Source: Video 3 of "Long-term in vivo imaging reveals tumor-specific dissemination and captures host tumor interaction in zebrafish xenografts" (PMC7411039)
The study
The authors inject human cancer cells into the blood circulation (duct of Cuvier) of transparent casper zebrafish embryos at about 48 h post fertilisation, then follow the cells for hours in the living fish by light-sheet microscopy (SPIM).

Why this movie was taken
It is a high-magnification time-lapse of injected metastatic breast cancer cells (MDA-MB231) inside the host, with no drug mentioned. Tumour cells are shown in green; magenta is the kdrl vascular reporter, shown in false colour. The exact transgenic line and tumour-cell label are not stated for this movie; the paper also uses a macrophage reporter, but the visible magenta pattern is vascular. Single panel. The printed clock runs from 00:00:00 to 11:12:00 h over 97 frames, about 7 min apart if evenly spaced. Scale bar 50 µm. A white arrowhead in the last frame is an annotation added by the authors.

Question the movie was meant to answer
How do injected tumour cells and the host cells near them behave towards each other over several hours?

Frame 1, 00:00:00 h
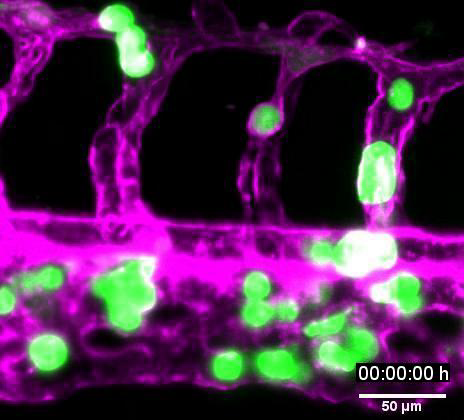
This is the tail circulation of a zebrafish embryo roughly two days or more old, with kdrl-reporter endothelium outlining the vessels. Blood normally leaves the heart through the caudal artery, the straight vessel below the dark somite blocks. Some of it climbs the intersegmental vessels to the dorsal longitudinal vessel, and it returns through the caudal vein plexus, the ventral network of channels. In embryos of this age the plexus also houses blood stem cells and many macrophages. Neither has a separate label here, but kdrl-driven reporters also light up blood precursors as they leave the aortic wall (PMC11136496), so a compact host-labelled body need not be endothelium.

The human breast cancer cells have already travelled from the duct of Cuvier and lodged throughout this bed. Most sit singly or in clumps in the plexus region, where flow is typically slow. Others occupy the artery and the intersegmental vessels, and a short chain lies at the dorsal junction. At about 15–25 µm, many are as wide as the vessels. One intersegmental occupant, about 35 µm long, is moulded to the tube and seems to plug it, which suggests arrest by size, though adhesion may contribute. Most cells are rounded with few protrusions, so there is little sign yet of active migration.

One frame cannot prove arrest or show which cells are still inside the lumen. The hours ahead test whether they stay, crawl, exit or die, and whether the endothelium remodels around them.

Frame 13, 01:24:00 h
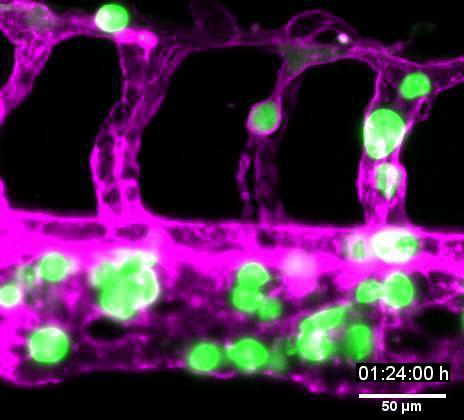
Arrest in this bed is proving partial. Within the first 7 minutes, two of the three cells at the dorsal junction vanish, probably dislodged by flow, while the third holds. The large clump in the caudal artery is also lost, and banded cell signals, probably from cells shifting during each scan, replace it until a bright cell settles there by 01:10.

The intersegmental plug I described as arrested actually creeps about 20 µm dorsally and rounds up. Hazy tumour signal lies in the vessel mouth behind it from early on and resolves into a smaller cell by 00:49, probably from the artery, although a fragment of the plug is possible. This slow advance fits pressure pushing a deformable cell against wall friction; active crawling could contribute.

In the plexus most cells stay, but they are not inert: the ventral pair shifts about 15 µm along the plexus and a neighbour elongates and changes shape. From 00:42 a round kdrl-reporter-positive body occupies the vacated dorsal junction, then flattens beside the remaining tumour cell. It may be a reshaping endothelial cell or a labelled blood cell; its identity and any response to the tumour remain unproven.

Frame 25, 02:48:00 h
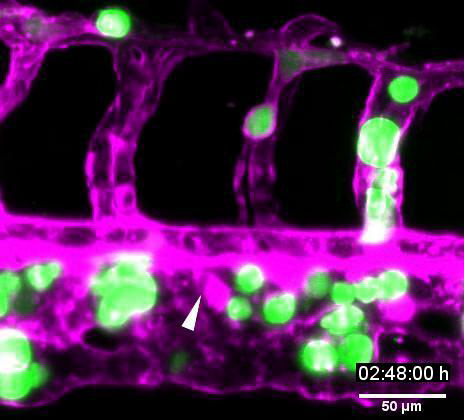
A host cell is now behaving as though it is inspecting the tumour cells. At 01:38 a compact body, bright in the host channel, first presses against the upper cell of the central plexus trio, and by 01:52 it has shifted to that cell's opposite flank, marked by the authors' arrowhead. At 02:06 it cannot be seen separately, and the upper tumour cell carries strong host-channel signal, probably from overlap. By 02:13 the body stands clear and by 02:20 it is about 20 µm across; it then returns and elongates against them by 02:48. Such shape-changing excursions suggest a macrophage, although a labelled blood precursor or endothelial cell remains possible. Macrophages in this tissue are known to take up material from blood stem cells (PMC9524573), which might lend them the label. No engulfment is evident.

Meanwhile the trio separates, whether by flow, crawling or host contact. Flow probably carries the ventral pair about 70 µm along the plexus between 01:38 and 01:45, too abruptly for crawling, to join a neighbour. The labelled body at the dorsal junction also shifts about 75 µm along the dorsal vessel by 01:31 and is gone by 01:38, which fits a cell released into flow better than wall endothelium. The arterial cell squeezes into the intersegmental vessel by 01:52 and stacks behind the plug, which no longer advances. The large plexus clump stays lodged.

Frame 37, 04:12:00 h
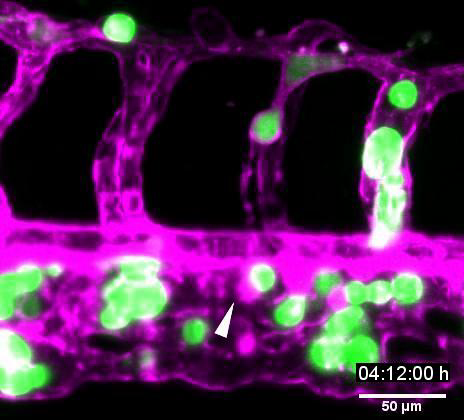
The suspected macrophage has moved from brief visits to sustained contact. It rounds up against the upper tumour cell by 03:02, and from 03:30 most of its signal overlaps that cell. It appears as a cap that shifts to the ventral side by 03:58 and still hugs the flank at 04:12. Spreading over a target and shifting around it fits macrophage probing or attempted engulfment, but the tumour cell stays round and bright, so no uptake is shown.

The lower partner leaves this contact by 03:02 and probably reappears about 30 µm away ventrally, where it then stays. Flow or host pushing could have freed it.

A second host-labelled body patrols the neighbouring tumour chain. It lies under the far end at 02:48, slides along the chain between 03:16 and 03:37, overlaps the near-end cell until about 03:58, and emerges beyond it by 04:12, about 40 µm in all. This near-continuous path fits one crawling cell, and none of the chain cells is lost. Ventrally, a dim tumour-labelled object breaks up and ends overlapping host signal, perhaps debris being cleared. The large clump and intersegmental plug remain locked in place.

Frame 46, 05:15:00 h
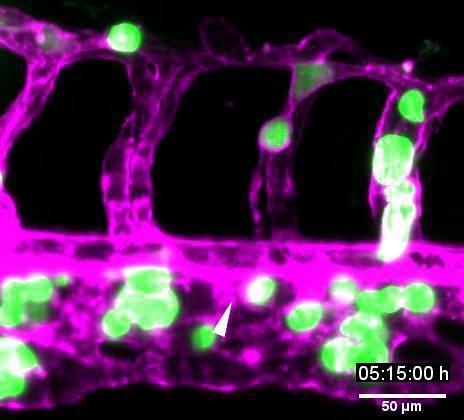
Host contact is deepening and now involves a second tumour cell. The suspected macrophage hugs the ventral flank of the upper tumour cell until about 04:33. The tumour cell turns oval by 04:40, and by 05:08 host signal overlaps most of it. Wrapping, and perhaps early engulfment, would fit, but a host cell lying above or below would look similar, and the tumour cell keeps its bright label.

The second host-labelled body leaves the near end of the tumour chain and presses onto the adjacent tumour cell from 04:26. By 05:15 its signal largely coincides with that cell. This repeated approach and overlap strengthens the macrophage reading, though identity is still unproven.

Flow still delivers tumour cells: one lodges in the artery at an intersegmental mouth at 04:33, edges into it by 04:40 and is gone by 04:47, so arrest there was brief. The intersegmental plug and large clump hold, while the dim ventral debris shifts along the plexus in pieces and fades from view, perhaps cleared or washed away.

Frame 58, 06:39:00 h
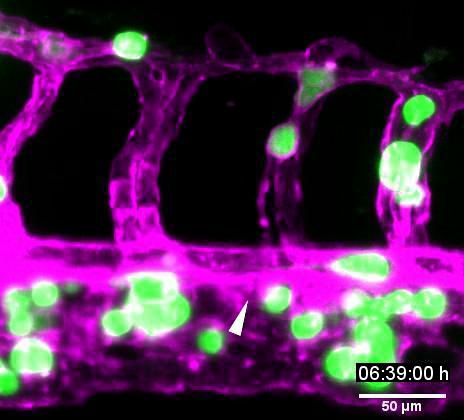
Host contact now looks like reversible probing, which weakens my suggestion of early engulfment. Host signal recedes from the upper tumour cell of the old trio by 05:57, exposing a bright, rounded cell, then overlaps it again from 06:11. Another compact host-labelled body travels roughly 20 µm through the ventral plexus, touches the lone tumour cell's ventral side from 06:11 to about 06:32, and has moved on past it by 06:39, when its signal is smaller and weaker. That cell also stays round and bright. Repeated approach and departure fits macrophage surveillance, though identity remains unproven.

The intersegmental stack partly unloads between 05:43 and 05:57: its long lower cell shortens into the vessel mouth at 05:50, then a teardrop-shaped cell appears in the artery just below, probably the same cell slipping back. A thin thread runs along the vessel ahead of its tip, which moves little, while its blunt end draws in by about 10 µm through 06:39. An adhesive tether resisting flow would fit, with contraction or crawling toward the tip possible. The upper plug, a small cell or fragment beneath it, and the large plexus clump hold.

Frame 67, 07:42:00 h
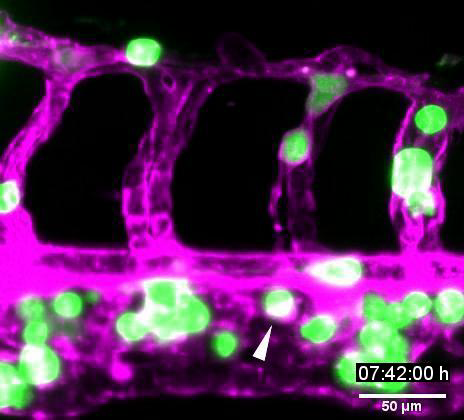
Host surveillance continues, and the suspected macrophage shows another cycle of departure and return. Host signal leaves the upper tumour cell of the old trio by 07:00. A host-labelled body is visible a short distance away at 07:14, then closes in, and by 07:42 its signal covers the tumour cell's ventral half. The tumour cell stays round and bright, so this looks like renewed contact rather than uptake.

The ventral host cell that had touched the lone tumour cell keeps going in the same direction, covering roughly 40 µm between 07:00 and 07:42. It creeps at first, then speeds up after 07:21 and stretches along its path at 07:28. An average near 1 µm/min with changing shape suits a crawling macrophage better than a cell swept by flow. It passes below the large clump without stopping, so not every nearby tumour cell holds it.

The arterial teardrop cell advances about 20 µm between 07:00 and 07:21, along the line its thin thread had already taken, then stops. This weakens my idea of a fixed tether. The advance runs the same way as flow earlier swept the ventral pair along the venous plexus, so it should be against the arterial stream. That favours extension and pulling along the wall over drag, though force is not measured. The intersegmental plug and large clump still hold.

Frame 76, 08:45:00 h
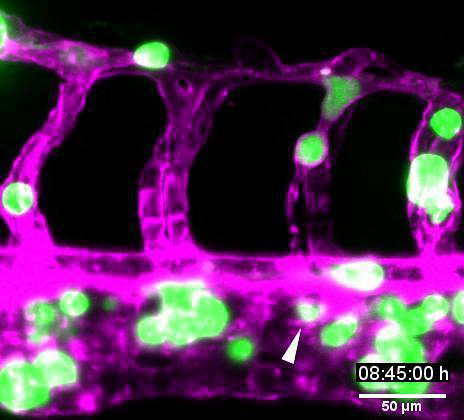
The first sign of tumour-cell loss under host contact appears here. Signal from the suspected macrophage covers nearly all of the upper cell of the old trio by 07:56, then shifts around it and partly recedes by 08:24. By 08:45 the remaining tumour body is irregular, dimmer and about 13 µm across, down from about 18 µm. Piecemeal uptake, or clearance of a dying cell, would fit and revives my engulfment idea. However, the cell also moved roughly 10 µm toward its neighbour, so leaving the imaged plane could also shrink it.

Elsewhere in the plexus, the lower cell of a dim cluster near the ventral pair shrinks from about 15 to 12 µm by 08:38, with host-labelled bodies close against the cluster. It looks faint at 08:45, but that is a single frame and does not show break-up; shrinkage with death or nibbling is possible. Host signal also spreads across the fragment beneath the intersegmental plug from 08:03, then partly uncovers it by 08:45, and briefly marks the near end of the tumour chain at 08:03–08:10. Contact alone is not destructive: the plug, large clump and arterial cell essentially hold as the tissue drifts.

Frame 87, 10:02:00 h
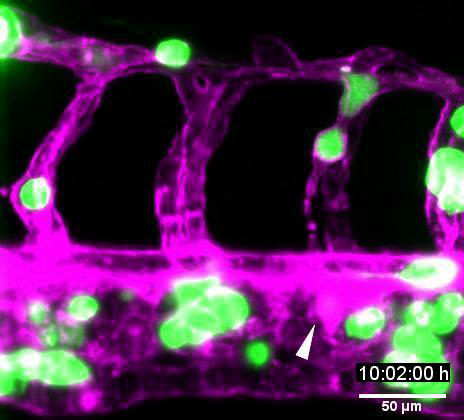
The tumour cell held by the suspected macrophage, the upper one of the old trio, is now lost from view in a way that favours uptake without proving it. Its label sinks to a pale haze by 09:06, yet a bright, elongated tumour body lies against host signal at 09:20, so the earlier dimming was not steady digestion; the cell probably moved in depth, or another briefly arrived. At 09:27 a single round body about 16 µm across carries both labels. Its tumour label then drops stepwise through 09:34 and 09:41, and from 09:48 only a faint, fading residue fills the outline of the host body. Engulfment with quenching of the label in an acidic phagosome would fit, but a tumour cell leaving the focal plane behind the host cell could look similar.

After allowing for tissue drift, the arterial teardrop cell advances tip-first by about 35 µm until 09:20, then reverses over 60 µm by 10:02 in two abrupt slips, trailing a thin tail. Crawling or gripping along the wall, followed by release and drag by flow, would explain this.

One of the ventral pair stretches along the plexus, while both cells of the dim neighbouring cluster shrink, the upper from about 18 to 12 µm. The large clump and intersegmental plug hold.

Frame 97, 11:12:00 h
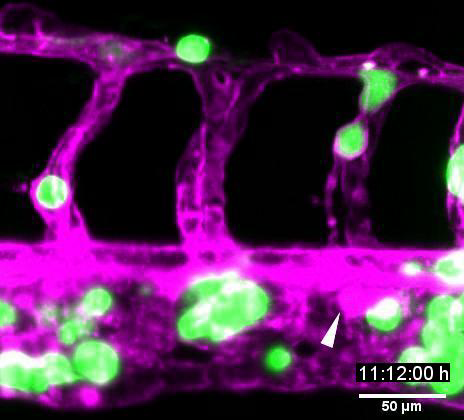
The suspected macrophage, still marked by the arrowhead, now leans on the remaining neighbour of the tumour cell that was lost. It is round at 10:23, then extends about 10 µm and presses against that neighbour by 10:51. Host signal already overlaps the neighbour's dorsal half when this interval begins, where the bright vessel wall also lies, so overlap alone does not mark a new attack, and the cell stays bright. The faint round residue of tumour label in the host cell fades nearly to background by about 11:00. That fits degradation of swallowed material, but uptake of the lost cell remains unproven.

The arterial cell largely holds its place, as far as the field edge lets us see, while its tail condenses into a separate bead by 10:37; a tether pinching off or retracting would fit. A cell lodged in the dorsal vessel, in view since about 08:10, vanishes between 10:58 and 11:05, probably flushed away, so even arrest lasting hours is reversible. The stretched ventral cell rounds up. In the dim cluster the upper cell fades to a haze amid host signal, whereas the lower one becomes larger and brighter by 11:12, so clearance is not uniform.

The large clump and intersegmental plug persist: over 11 hours, host contact is repeated and selective, and only some tumour cells are lost.

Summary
Circulating tumour cells lodge where the embryo's tail vessels are narrow or, typically, slow-flowing, while mobile host cells move among them. At 00:00 most tumour cells already occupy the caudal vein plexus, with others in the artery, intersegmental vessels and dorsal vessel. Arrest is unequal: two dorsal-junction cells and the arterial clump are lost within minutes, and a cell in the dorsal vessel goes at 11:05 after hours in place. An intersegmental plug creeps about 20 µm and then holds, as does the large plexus clump.

From 01:38 a compact, shape-changing host cell, probably a macrophage, approaches the central plexus trio. It contacts the upper tumour cell for hours, with withdrawals around 05:57 and 07:00–07:14. That tumour cell looks smaller and irregular at 08:45 and bright again at 09:20. At 09:27 one round body carries both labels, and by 09:48 only a faint residue remains in the host cell's outline. The host cell then presses against the neighbouring tumour cell by 10:51. Meanwhile, in a dim cluster farther along the plexus, one cell shrinks and fades amid host signal while another persists.

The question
The movie answers this partly. Tumour cells mostly stay lodged, but some shift, deform, join others or are lost, probably mainly through flow. Mobile host cells approach, wrap around, leave and revisit selected tumour cells (01:38–02:48, 03:30–04:33, 05:57–07:42), and contact often leaves the target intact. The 08:45–09:48 sequence fits engulfment of one cell, and a tumour-label residue that fades inside the host outline until about 11:00 supports it. Overlap in depth or movement out of the imaged plane remains possible. Macrophage identity is inferred from behaviour, since the visible channel is described as vascular; kdrl-driven reporters can also mark blood precursors (PMC11136496). Extravasation is not demonstrated.

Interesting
1. Endothelium around lodged cells. The round cell in the middle intersegmental vessel keeps a kdrl-reporter rim throughout, and the wall bulges around another cell two vessels away from the time it enters view, about 08:10. The rim could be simple stretching or active wrapping, which promotes extravasation in related zebrafish models (PMC8222393). I am confident of the rim but not of wrapping. Junction labelling, lumen dye and sectioned volumes would separate these.

2. A dim cell that brightens. A faint tumour-labelled body where that same vessel meets the dorsal vessel brightens steadily until 11:12. Its total signal rises roughly ninefold while its bright area grows only slightly, and the round cell below gains about half. A cell that merely contracts would keep its total signal, so contraction alone does not explain this. Movement into focus, rising label or uptake by endothelium are possible. My confidence is high for the change and low for the cause. Full stacks with separate nuclear and membrane labels would help.

3. Reversible arterial movement. The teardrop cell sends a thin thread ahead, advances tip-first in steps, apparently against the stream, slips back over about 60 µm by 10:02, and leaves a bead by 10:37. Adhesion, crawling and flow may compete. Confidence is moderate. Imaging flow and actin while slowing the heart or blocking integrins would test this.

